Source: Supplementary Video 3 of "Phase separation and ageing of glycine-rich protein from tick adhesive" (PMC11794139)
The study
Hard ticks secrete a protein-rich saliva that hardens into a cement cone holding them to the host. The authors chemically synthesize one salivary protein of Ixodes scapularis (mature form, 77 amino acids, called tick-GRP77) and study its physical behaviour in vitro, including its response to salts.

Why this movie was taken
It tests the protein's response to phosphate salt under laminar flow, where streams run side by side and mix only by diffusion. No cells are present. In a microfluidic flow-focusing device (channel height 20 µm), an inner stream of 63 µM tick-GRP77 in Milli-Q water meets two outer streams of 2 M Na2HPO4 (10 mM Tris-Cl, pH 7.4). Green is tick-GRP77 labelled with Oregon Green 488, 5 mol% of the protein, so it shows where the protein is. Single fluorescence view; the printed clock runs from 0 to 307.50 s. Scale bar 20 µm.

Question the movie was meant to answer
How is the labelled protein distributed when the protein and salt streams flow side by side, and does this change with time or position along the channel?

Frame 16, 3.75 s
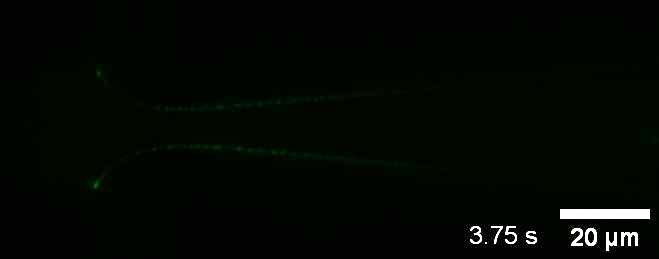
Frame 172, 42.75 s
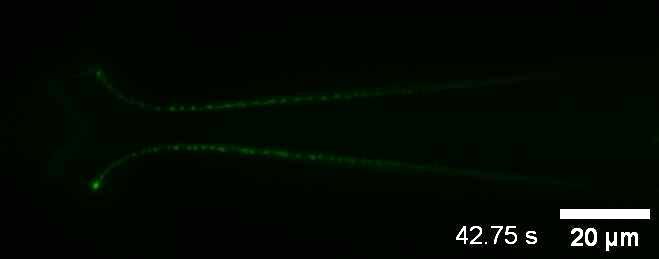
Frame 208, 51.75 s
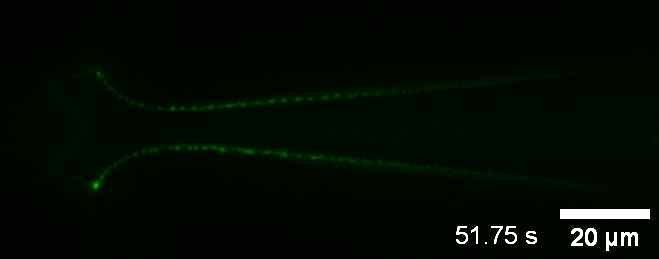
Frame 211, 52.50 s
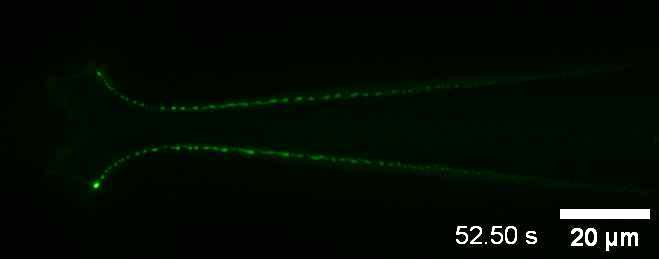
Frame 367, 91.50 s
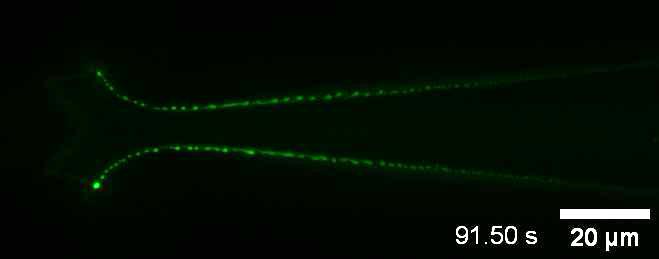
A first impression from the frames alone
Protein assemblies creep downstream and join, but stay elongated for minutes. Seen: spots move about 1 µm in the first tens of seconds and progressively less later; some catch slower neighbours and join. The pair near the dimmer corner joins at about 186 s and is still elongated two minutes later. Established: a runny droplet of micrometre size rounds up within seconds, and freely carried particles would leave the view. Inference: the condensate is probably very viscous, gel-like, or pinned to the channel floor or ceiling. The slowing could mean stiffening with age or stronger grip as patches enlarge. A tethered thread stretched from the corners is another possibility and predicts displacement rising with distance from the corner. This behaviour, soft enough to join yet held against flow, is the property most relevant to cement.

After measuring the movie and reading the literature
Tick-glue droplets creep, join and stop under flow
Micrometre-sized droplets of a tick-saliva protein growing where protein and salt streams meet creep downstream at nanometres per second, catch slower neighbours, and stop earlier at the channel throat than 30-60 µm further along, while the one joined pair measured stays stretched along the flow.

Where the protein stream meets phosphate, tick-GRP77 condenses into two rows of micrometre-sized droplets. The first reader thought that these creep downstream, join and stay elongated, and might be very viscous, gel-like or pinned. The limits come first: this is one run with two rows, without depth, flow-off or flow speed, and no other movie of the paper that I opened has flow.

The creep is real. Kymographs show spots translating downstream, the wall film hardly drifts, and an injected shift is recovered in 11 of 11 segments. Speeds before 52.5 s look higher, but those frames are poorly encoded and the pattern steps by about 0.3 um there, so I do not rely on the sudden slowing.

Later slowing depends on place. At 56-105 s, 14 of 21 throat tracks and 16 of 23 tracks at 65-95 um move. At 155-205 s only 1 of 20 throat tracks does, against 13 of 22 downstream, in the same direction in both rows. A common ageing clock or failing flow does not give this alone. It is not a clean travelling front either: in the upper row a segment before the throat stops late, and two far segments stop early. Seven of 20 throat tracks even read slightly upstream late on. A thread tethered at the corners is rejected, because displacement is unrelated to distance.

Joining is one-sided. In 21 of 21 closings the upstream partner moved down; in 2 of 21 the downstream partner moved back. This looks like drag carrying loose droplets onto held ones. The named pair, a single case, becomes one peak between 190 and 195 s, contracts from 2.6 to 2.1 um and stays about twice as long as wide. Free condensates round up in seconds, but in another buffer, without wall, flow or supply. Elongation alone does not show a gel.

The paper already states that the droplets stick to the walls, grow and are deformed by flow, and shows tear-shaped ones. Wall-held viscous or softly viscoelastic condensate is therefore the best reading, at about 0.75. I found no creep, catching or place-dependent stop in the parts I read and viewed. The opened literature on arrested or slow fusion concerns free or simulated droplets.

What stops the droplets is untested. Grip, local ageing and crowding each fit in part; neither brightness nor contrast at stopping orders the segments. This is a modest, quantified extension of a behaviour the paper reports.

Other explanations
1. One common stiffening clock or a global fall in flow as sole cause: disfavoured, 13 of 22 downstream tracks still move when 1 of 20 throat tracks does. 0.1. Local ageing remains possible, 0.25.
2. Stretched thread tethered at the corners: predicts displacement rising with distance; none found in 67 tracks, and near-stationary spots sit among movers. Below 0.05.
3. Grip increasing with size: the throat brightens early and the brightest spots are still. Against: the dimmest also barely move, and line brightness at stopping orders segments no better than time (upper layer CV 0.37 vs 0.32; brightness at last motion 39-125 upper, 59-170 lower). 0.25 as main cause.
4. Crowding against pinned neighbours: fits one-sided catching. Against: line contrast at last motion varies (0.08-0.43) without a common value. 0.3.
5. Named pair is two objects overlapping at different depths: not excluded by a single view; contraction from 2.59 to 2.11 um favours joining. 0.15.
6. Compression, drift or saturation: explains doubtful early speeds and some late widening, not creep after 53 s. Below 0.05.
7. Lop-sided growth mimicking motion: upstream edges also advance, but it may explain the small late upstream shifts. 0.1.

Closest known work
Nearest opened: PMC11794139 (source). Same droplets, wall adhesion, growth and shear deformation. Left as new: measured creep, one-sided catching, earlier stopping at the throat than at 65-95 um.
PMC8924231 (opened, passages): simulations where maturation competing with coalescence leaves aspherical condensates; same elongated end state, no wall, flow or creep.
PMC8514506 (opened, passages): fusion of four condensate types governed by shear relaxation; free droplets, fusion in about 0.03-1.8 s; no wall or creep.
PMC12289542 (opened, passages): review of condensate rheology and wetting.
PMC11788481, PMC4667246 (openings only): kinetic arrest of fusion; contact-line pinning.
PMC6724727 could not be opened. Nine searches retrieved no tracking of condensates creeping on a wall at a co-flow interface; the search covers titles and abstracts only.

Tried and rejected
Tethered thread. Single common clock as sole cause. Smooth downstream-travelling stop, claimed in my first draft, withdrawn after per-segment timing. Collapse of stopping on line brightness (not better than time) or on contrast (no common value). Abrupt slowing at 52.5 s (image-quality seam). Segments beyond about 100 um before about 100 s correlate poorly, so early absence of motion there is not evidence. One tracking run failed and was repeated.

